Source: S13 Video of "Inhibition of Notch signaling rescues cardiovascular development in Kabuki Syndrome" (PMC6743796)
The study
The authors make zebrafish lacking Kmt2d, a histone methyltransferase often mutated in Kabuki Syndrome, and study heart and blood vessel development. They test what the Notch pathway does by using DAPT, a γ-secretase inhibitor that blocks Notch receptor cleavage.

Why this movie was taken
It is the wild-type, drug-treated member of a set of four (wild type or kmt2d mutant, DMSO solvent or DAPT). The embryo had 50 µm-scale vessels imaged live after DAPT (50 μM) from 1 to 2 days post fertilization (dpf) and washing; filming is from about 3 dpf. 'Wild type' may include heterozygotes. The kdrl:GFP transgene labels endothelial and endocardial cells; contrast is inverted, so GFP is dark. Single panel, confocal maximum projection, side view of the region where the aortic arches develop, head to the left. Stated interval 20 min for 10 h, but the file has only 16 frames, so its exact timing is unsure; no clock. Scale bar 50 µm.

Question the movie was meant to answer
How do vessels and endothelial cells in the aortic arch region look and behave over time in a wild-type embryo after earlier Notch inhibition?

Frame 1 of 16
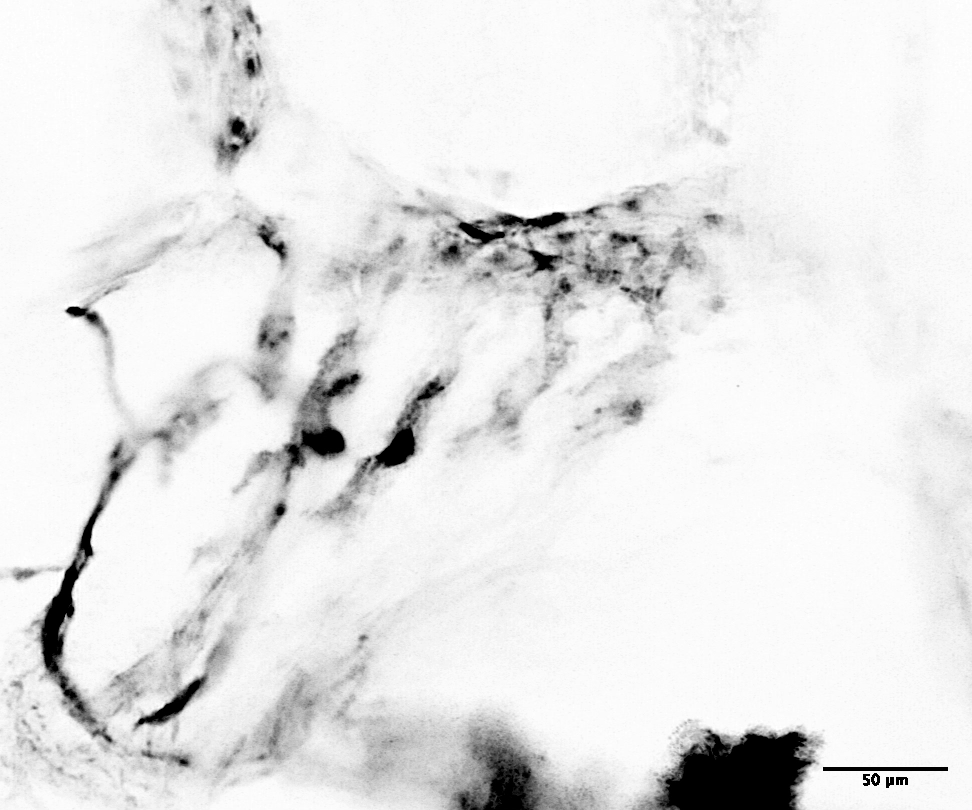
The endothelium here is building the pharyngeal circulation. In zebrafish generally, blood leaves the heart through the ventral aorta, climbs the paired aortic arches through the pharyngeal arches, and collects in the dorsal aortae. kdrl:GFP reports the endothelial cells lining these vessels, and endocardium, but not blood or flow. Dll4–Notch signalling normally lets leading tip cells restrain sprouting by their neighbours and supports arterial identity. DAPT blocked that cleavage from 1 to 2 dpf and was then washed out, so the movie tests what an earlier Notch loss leaves behind, about a day into possible recovery.

At about 3 dpf the network is present but uneven. Several oblique endothelial strands, probably the developing arches, run between the ventral tissue and a dense dorsal plexus beneath a clear rounded space, probably the otic vesicle. The most rostral vessel is a continuous, slender curved cord, whereas many strands behind it are faint or seem interrupted, though depth could explain some gaps. Two strands carry strongly labelled, rounded swellings, perhaps compact or clustered endothelial cells; short side projections nearby may be sprouts. The intense ventral signal may include endocardium. One frame cannot show whether these cells are migrating, sprouting or retracting, nor attribute the pattern to DAPT without the DMSO control.

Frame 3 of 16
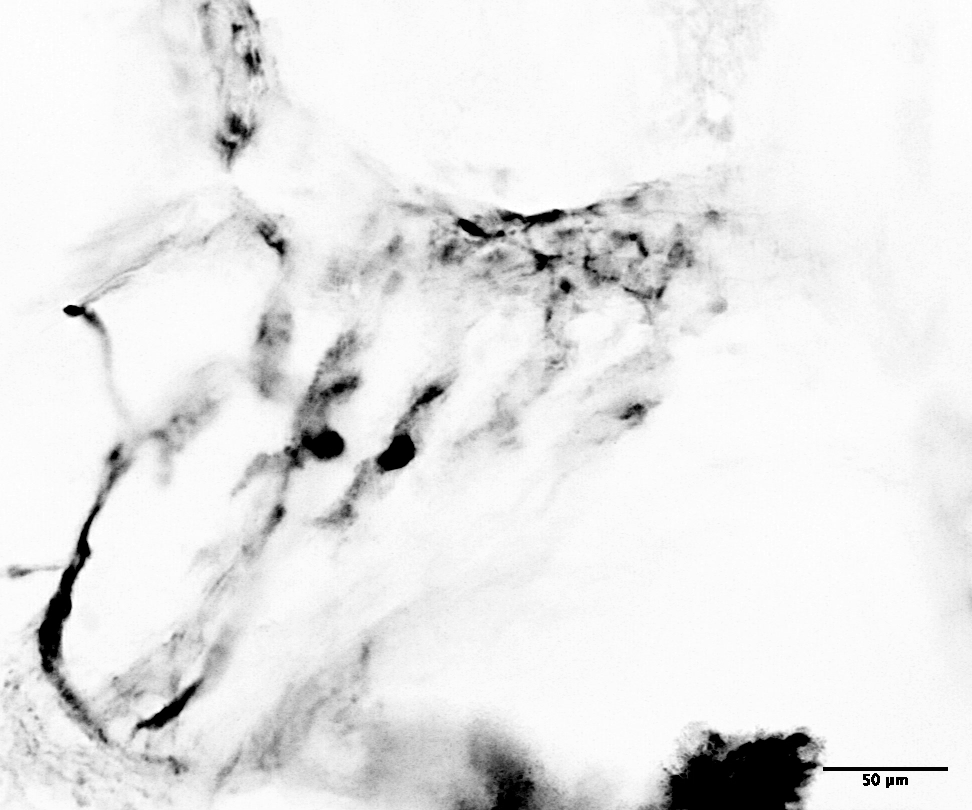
The endothelium is adjusting cell shape within a largely fixed network: no arch strand has visibly joined, detached or regressed, and the rostral vessel keeps its course. In the dorsal plexus, cells at the caudal end now form sharper cords around small gaps. This may be endothelial rearrangement into a mesh, though a slight focus shift could also sharpen these outlines.

The two strongly labelled swellings stay in place on their strands and become rounder and more sharply bounded. They are therefore not migrating along the arches. Rounding could precede division, but neither has split, and they were already compact at the start, so stable clusters or bulging vessel segments remain possible. Below the caudal swelling, the strand's ventral end becomes denser and blunter, while a small cell on the neighbouring strand elongates. Both probably reflect actin-driven shape change and shifting contacts; neither is clearly a growing sprout. None of this can yet be assigned to the earlier Notch block.

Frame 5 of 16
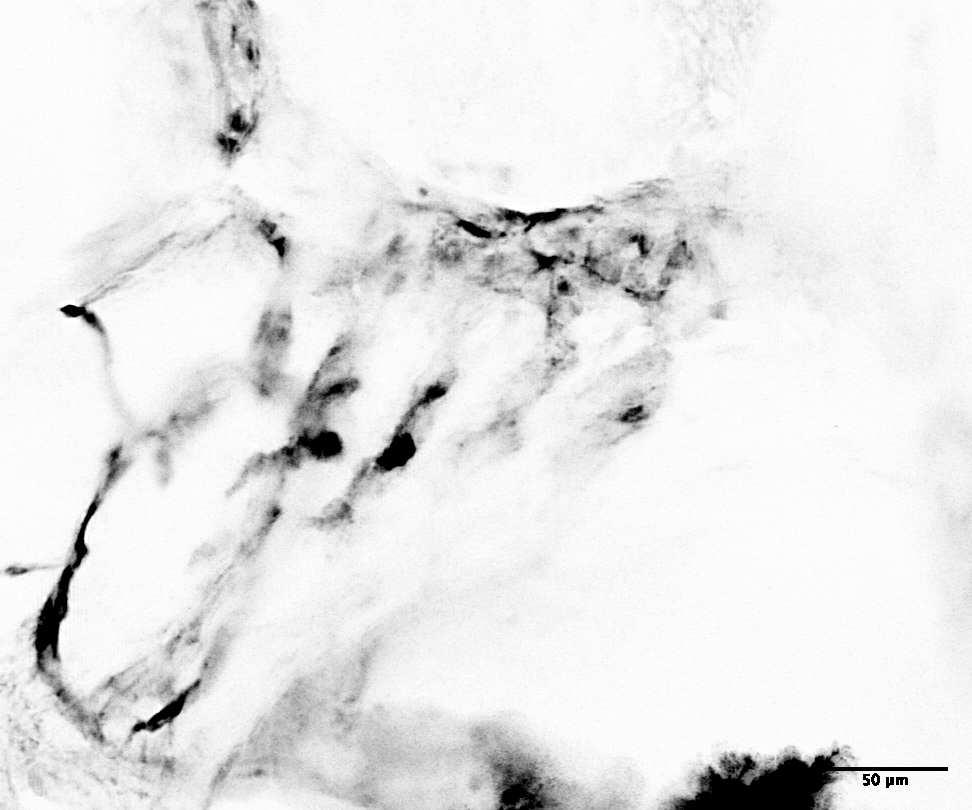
The endothelial cells keep remodelling their edges while the arch network holds its layout: no strand has clearly joined, broken or regressed. The rostral vessel changes most, because its ventral part loses strong label and narrows into paler cords where it curves toward the midline. Its cells may be thinning or shifting apart there, although a change of depth would look similar. The two strongly labelled swellings lose the smooth, round outline they had earlier, and become more irregular without moving along their strands or splitting. This weakens the idea that they were rounding up to divide. They are more likely cells or clusters changing shape through cortical actin and their contacts, although bulging vessel segments remain possible.

Beside the rostral swelling, the side projection is now a more continuous band pointing toward the head and ventrally. It may be a cell process being extended, but it has gained little length and reaches no new partner. The blunt ventral end below the caudal swelling fades, so its earlier thickening was not sustained growth.

The large ventral signal shifts caudally by about 11 µm between one frame and the next and keeps its new position. This one-off jump fits a heart that has shifted in place better than endocardial growth, and its ragged margin fits beating during scanning.

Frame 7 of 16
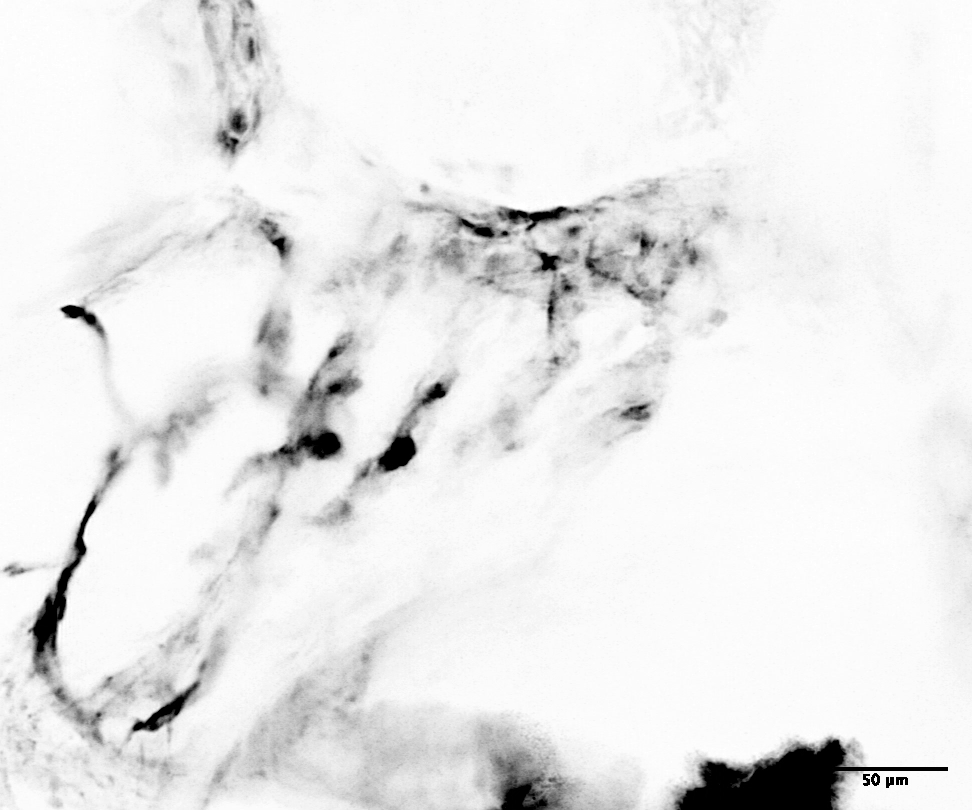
The endothelium keeps its arch layout, and remodelling shows most in individual cells. The clearest change is in the strand descending from the dorsal plexus: its beaded, irregular upper part straightens and narrows to less than half its former width, about 8 to 4 µm, and becomes more strongly labelled. Its cells are probably aligning or tightening their contacts, though no lumen or new connection is visible. On the most caudal strand, the brightly labelled cell flattens from a compact, patchy body into a spindle, perhaps elongating along the vessel.

The mesh at the caudal end of the plexus loses some of its crisp cords, so its earlier sharpening was not steady consolidation; a focus shift may contribute. The two swellings stay in place and undivided, but the strongly labelled part of the rostral one contracts by about a fifth while the caudal one shrinks less. A compact cell on the strand just ventral to the rostral swelling also fades. The changes near the rostral swelling are therefore not simply overall dimming, although local depth could still matter. The projection beside it gains no clear length, which argues against active sprouting there. Whether this limited growth reflects the earlier Notch block needs the DMSO control.

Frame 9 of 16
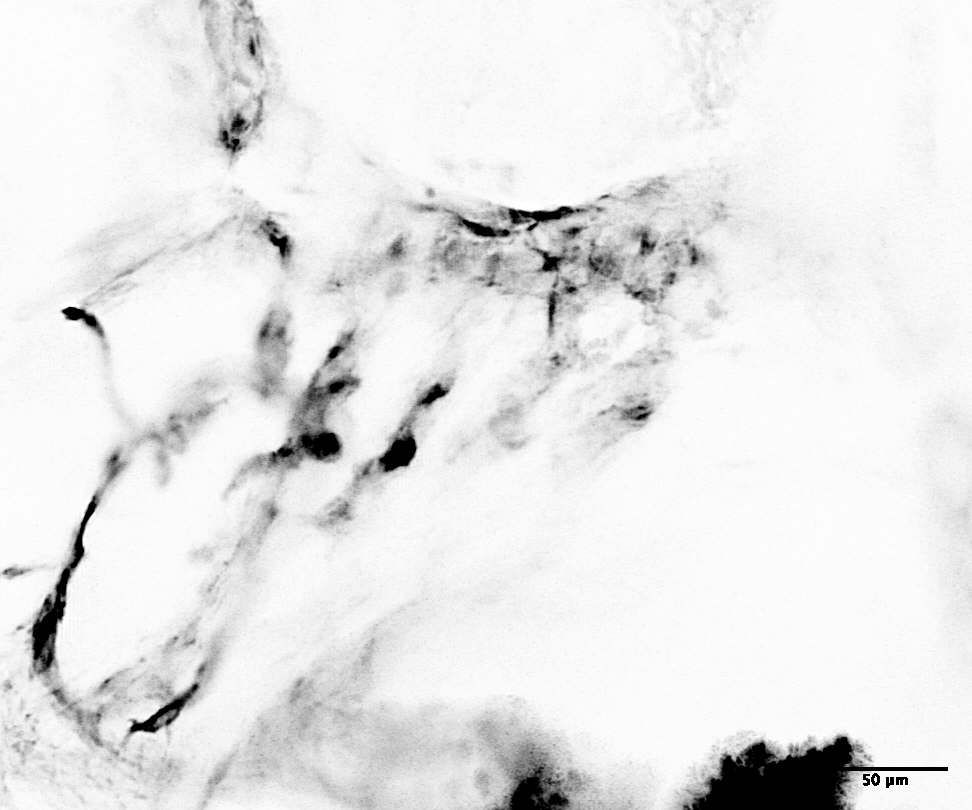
The endothelium still holds its arch layout, and the clearest changes are in the caudal, fainter strands and the plexus above them. In the strand behind the caudal swelling, a diffuse patch of cells resolves into a curved rim around a paler centre. This could be endothelium wrapping a small lumen, or cells rearranging at the vessel edge, but without a flow marker neither can be confirmed.

In the caudal plexus, the oblique cord loses definition and its cells look like broader, rounded patches, so the mesh is still changing its contacts rather than settling into stable tubes; a focus shift could contribute. The brightly labelled cell on the most caudal strand does not elongate further, and now looks streaked, so its earlier spindle shape was not the start of steady extension. Heart motion during scanning may cause the streaks.

In the ventral half of the rostral vessel, slender overlapping cords stand apart where the label was solid, probably neighbouring endothelial cells becoming separately visible. The two swellings remain in place and undivided, and the rostral one does not contract further here, although a thin, pale arc has become faintly visible on its caudal side. No strand reaches a new partner, which fits a network that is reshaping rather than sprouting.

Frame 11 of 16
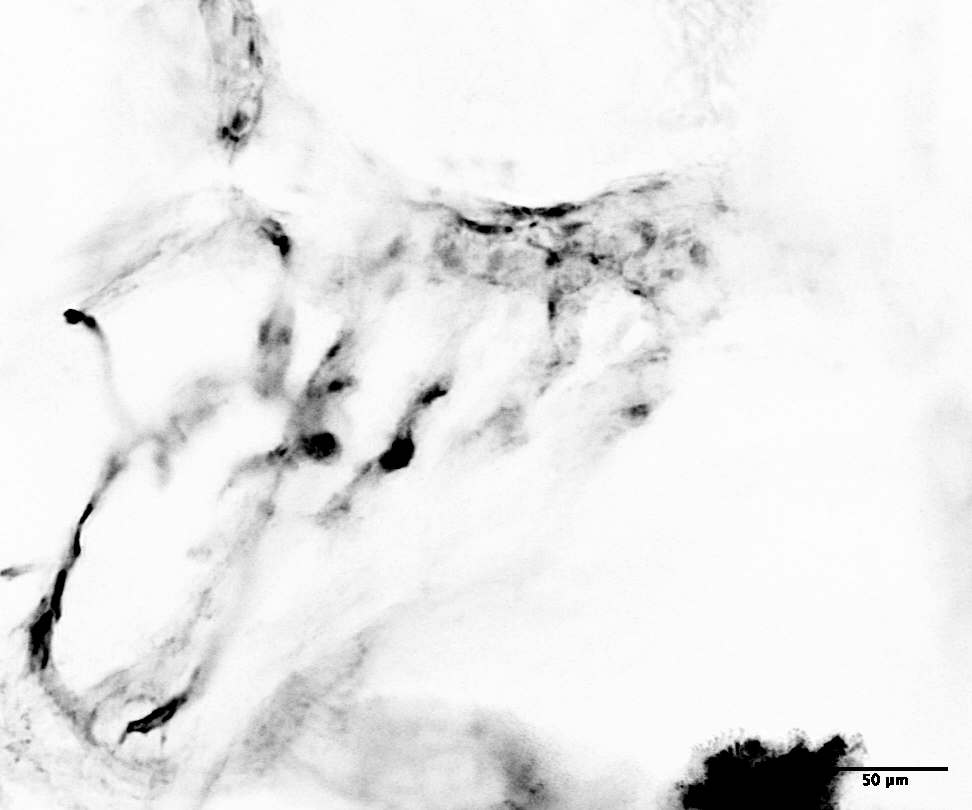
The endothelium is still rearranging within a fixed network: the arch strands neither join nor break, and both swellings stay in place undivided. In the caudal plexus, an oblique cord sharpens again and meets the descending strand at a branched node, with paler rounded spaces between cords. The plexus shifts about 2 µm dorsally at the end of the interval, just as its pattern changes and a strongly labelled cell in it fades to a pale patch. Contacts may be shifting within a persistent mesh, but a new depth of the tissue could produce much of this.

The descending strand becomes somewhat wider and less distinct, and its lower part is a fainter, looser trail reaching ventrally. The curved rim behind the caudal swelling also dissolves into a diffuse patch, which weakens the reading of a forming lumen.

In the rostral vessel, the label breaks into separate spindles dorsally and slender, overlapping segments ventrally, and the strongly labelled part shrinks by about a fifth. Neighbouring endothelial cells may be sliding along one another or thinning. The vessel keeps its course, so this is local thinning at most, not loss of the vessel. The rostral swelling contracts again by a similar proportion while the caudal swelling does not, so general dimming is not the whole cause.

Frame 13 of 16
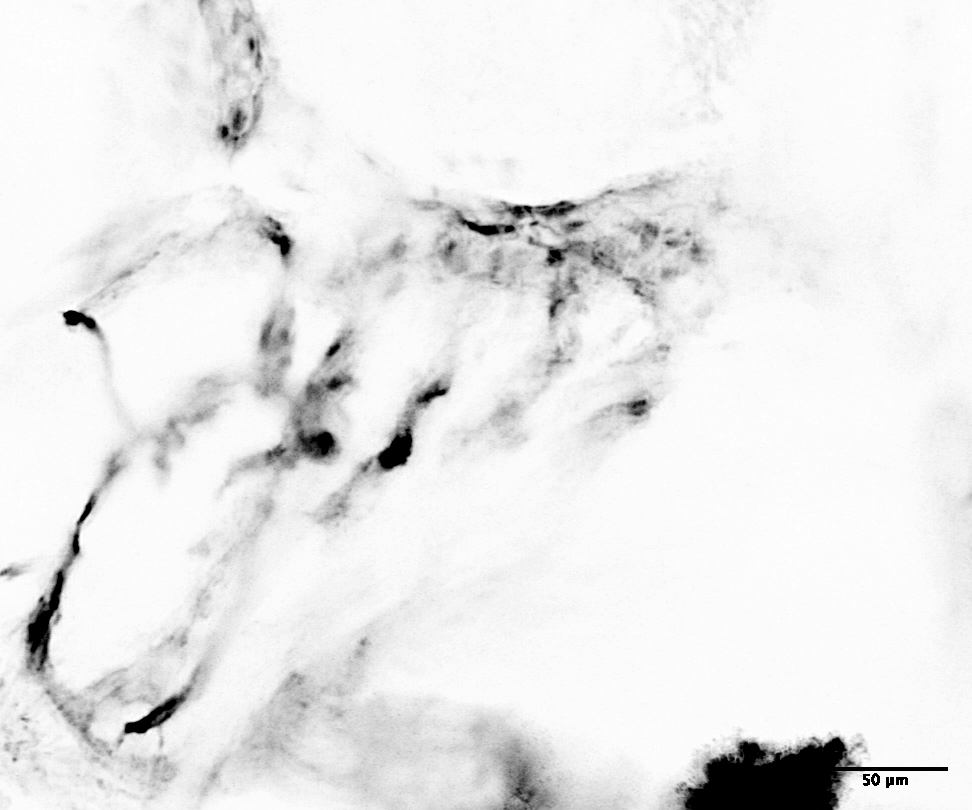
The endothelium keeps the same arch connections, and the most informative change is in the rostral swelling. Its strongly labelled part shrinks by about a third to a smaller, uneven core, leaving a paler fringe around it, while the thin arc on its caudal side becomes clearer. This favours a bulging vessel segment, a compact cell beside a thin-walled space, or a short vessel loop seen beside the strand, over a single solid cell; without a flow marker a lumen is unproven. The caudal swelling stays compact but becomes more angular, drawn out along its strand. Neither divides or moves away.

The descending strand's narrow upper part loosens into a wider, patchy trail, and the oblique plexus cord blurs while the node joining them persists. Endothelial contacts are probably shifting around a stable junction, although focus may contribute. In the rostral vessel, the slender ventral segments lie a little closer together again, but the dorsal spindles remain apart and the vessel does not regain its earlier label. Regrouping of the cells therefore does not reverse the thinning. Still, no new sprout has formed a connection.

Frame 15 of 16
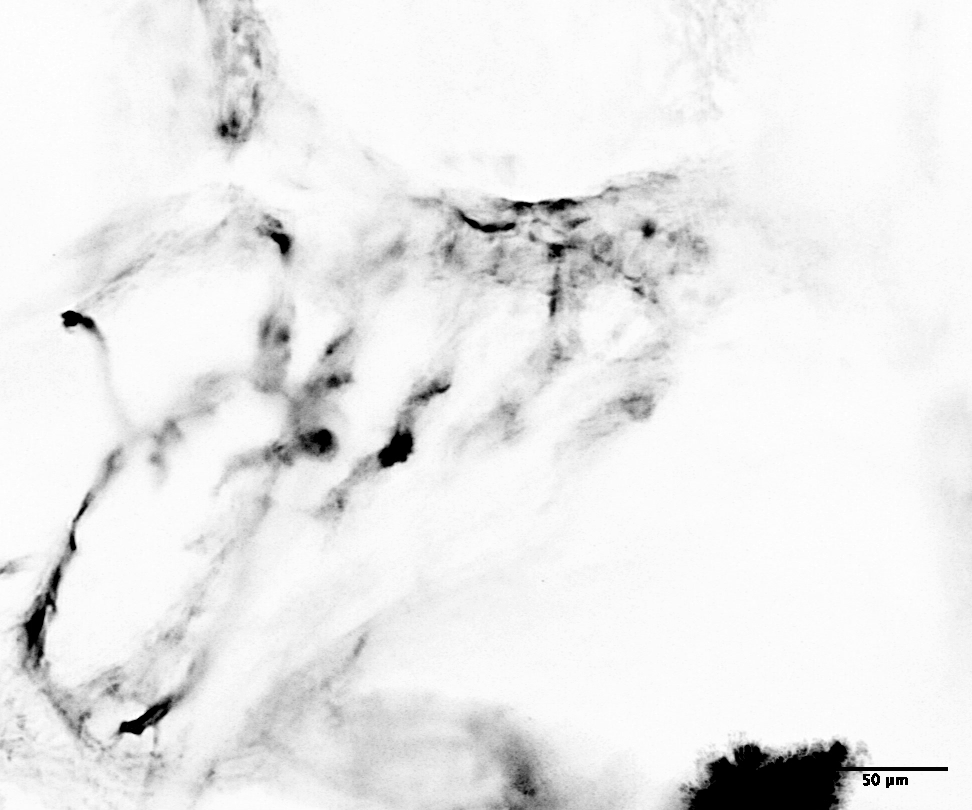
The endothelium reshapes individual cells again without changing how the arches connect. In the caudal plexus, a small, compact, strongly labelled body replaces what had been a pale patch. A strongly labelled cell lay at the same place relative to the node earlier in the movie, so this is more likely that cell becoming compact again, or returning to the imaged depth, than a new arrival; rounding before division remains possible. The descending strand tightens back into a narrow line below its persistent node, so it alternates between looser and more aligned states rather than maturing steadily.

On the most caudal strand, the bright cell loses its compact core and becomes a broader, fainter patch, probably spreading or thinning, though depth could contribute. The rostral vessel loses about another third of its strongly labelled area, and its middle becomes a frayed, slender cord. Its cells are probably thinning or sliding apart, though it may also be leaving the imaged depth as it moves rostrally. The rostral swelling keeps its paler fringe around a dense core, making a thin-walled bulge more plausible, but a lumen remains unproven. The caudal swelling becomes lobed without dividing. There is no sign of renewed sprouting; linking this to earlier Notch loss still requires the DMSO control.

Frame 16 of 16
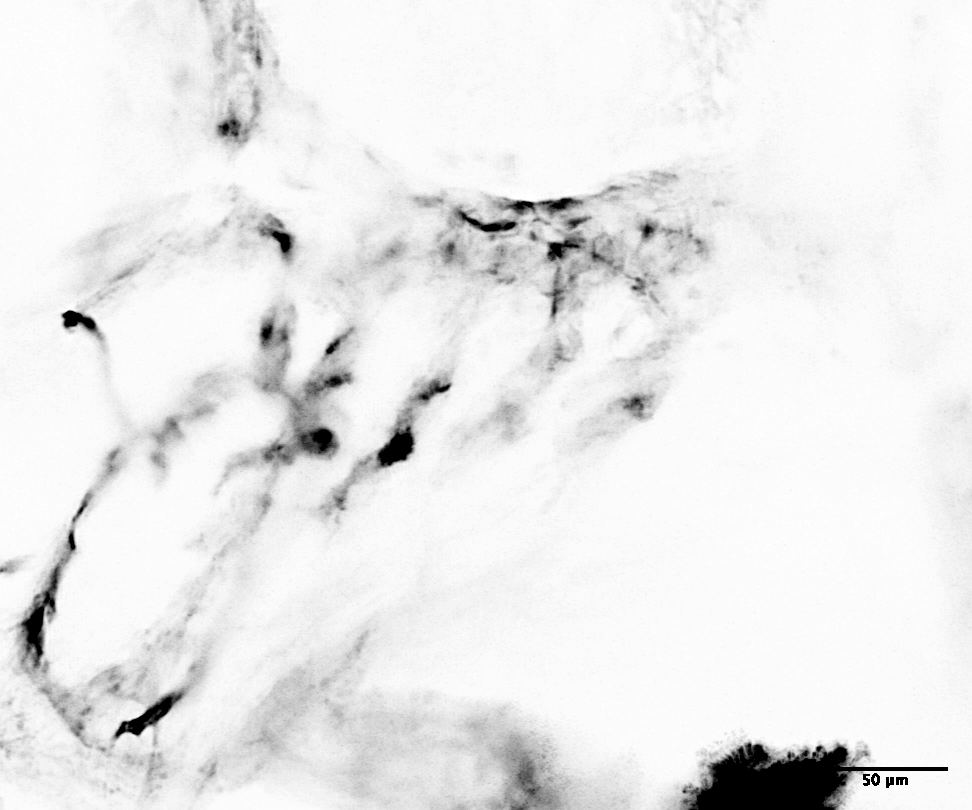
The endothelium ends the movie with the same arch layout, and this last interval brings only small changes in cell shape. The compact body in the caudal plexus neither splits nor rounds up further; it becomes softer and more irregular, which weakens the suggestion of an approaching division. On the most caudal strand, the bright cell regains a small dense core, so its apparent spreading was not sustained. The descending strand stays narrow below its persistent node, while both swellings remain in place and undivided, the rostral one still within its paler fringe.

Across the movie, two kinds of change emerge. Cells in the caudal plexus and its descending strand fluctuate around stable junctions, with focus contributing. The rostral vessel and rostral swelling instead lose about 70% of their strongly labelled area, against about 20% in the caudal swelling, which suggests local thinning or a local change of depth rather than bleaching alone. The tissue also spreads: the rostral vessel ends about 12 µm farther from the plexus node, so growth probably carries the network apart without breaking it. No sustained sprouting, fusion or clear division is visible, and no strand is seen to disconnect. Earlier Notch inhibition may have set this uneven pattern before filming, but only comparison with DMSO embryos can test that; kdrl:GFP alone cannot show whether the arches carry blood.

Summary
In zebrafish, endothelial cells line the aortic arches that carry blood from the heart to the dorsal aortae, while Dll4–Notch signalling limits sprouting and supports arterial identity. Arches 3–6 normally sprout dorsally in head-to-tail order between about 24 and 42 hours (PMC7847271), so DAPT at 1–2 dpf overlapped their assembly. This embryo was filmed from about 3 dpf, after washout; the 16 frames span about 5 h at 20 min spacing, or about 10 h if they cover the stated duration. From frame 1 the network was uneven, with a continuous rostral vessel and patchier strands behind it. Its layout persisted to frame 16, with no clear sprouting, fusion or division. Cells in the caudal plexus and descending strand repeatedly changed shape, though focus may contribute. Other changes were sustained: the rostral vessel and the rostral swelling each lost about 70% of their strongly labelled area (the caudal swelling about 20%), the strand ventral to the rostral swelling faded, and the tissue spread, with the rostral vessel moving about 7 µm rostrally and the plexus node about 7 µm dorsally and caudally.

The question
The movie answers partly. It shows that this treated embryo has vessels across the arch region, and that their connections change little while individual endothelial cells change shape (frames 1, 5, 9, 13 and 16). The strands are narrow, uneven and often faint, and two carry persistent swellings. For comparison, an untreated wild-type embryo filmed from 3 dpf (S5 Video) has broad tubular arches joined to a smooth dorsal vessel. The difference is consistent with arches disturbed by early Notch loss, but one embryo each, with different imaging, cannot establish that DAPT caused it. Active sprouting or migration along strands is not evident. Fading strands could be thinning, but bleaching or depth could also contribute, so early regression cannot be excluded. The movie does not show whether Notch signalling had recovered or whether vessels carry blood.

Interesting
1. The rostral swelling shrinks steadily from a dense mass (frame 3) to a core within a paler fringe (frames 13–16), with a thin arc beside it faintly visible by frame 9. It may be a compact cell beside a thin-walled bulge, an opening lumen, or a short vessel loop like those beside the arches in a sibling movie (S11 Video). Confidence is high for the change, low for the cause. Microangiography with kdrl-driven membrane and nuclear reporters would distinguish these.

2. The network stretches: the distance from the rostral vessel to the plexus node grows steadily from about 221 to 233 µm (frames 1–16), as the two move in opposite directions. Settling or drift of the embryo as a whole would not change this distance, so growth of the pharyngeal tissue is the likelier cause; changing tilt is the main alternative. Confidence is moderate. Tracking endothelial nuclei alongside labelled cartilage or neural crest in three dimensions would test this.

3. The rostral vessel frays into separate slender segments (clear from frame 7 to 16), and the compact cell ventral to the rostral swelling fades (frames 5–12), while the caudal swelling and the rostral vessel's dorsal junction stay strongly labelled. This could be local thinning, cell departure or early pruning, perhaps under stretch, but local depth remains possible. Confidence is moderate for the change, low for the cause. Depth-resolved stacks, a junction marker and a flow marker, compared with DMSO siblings, would test it.

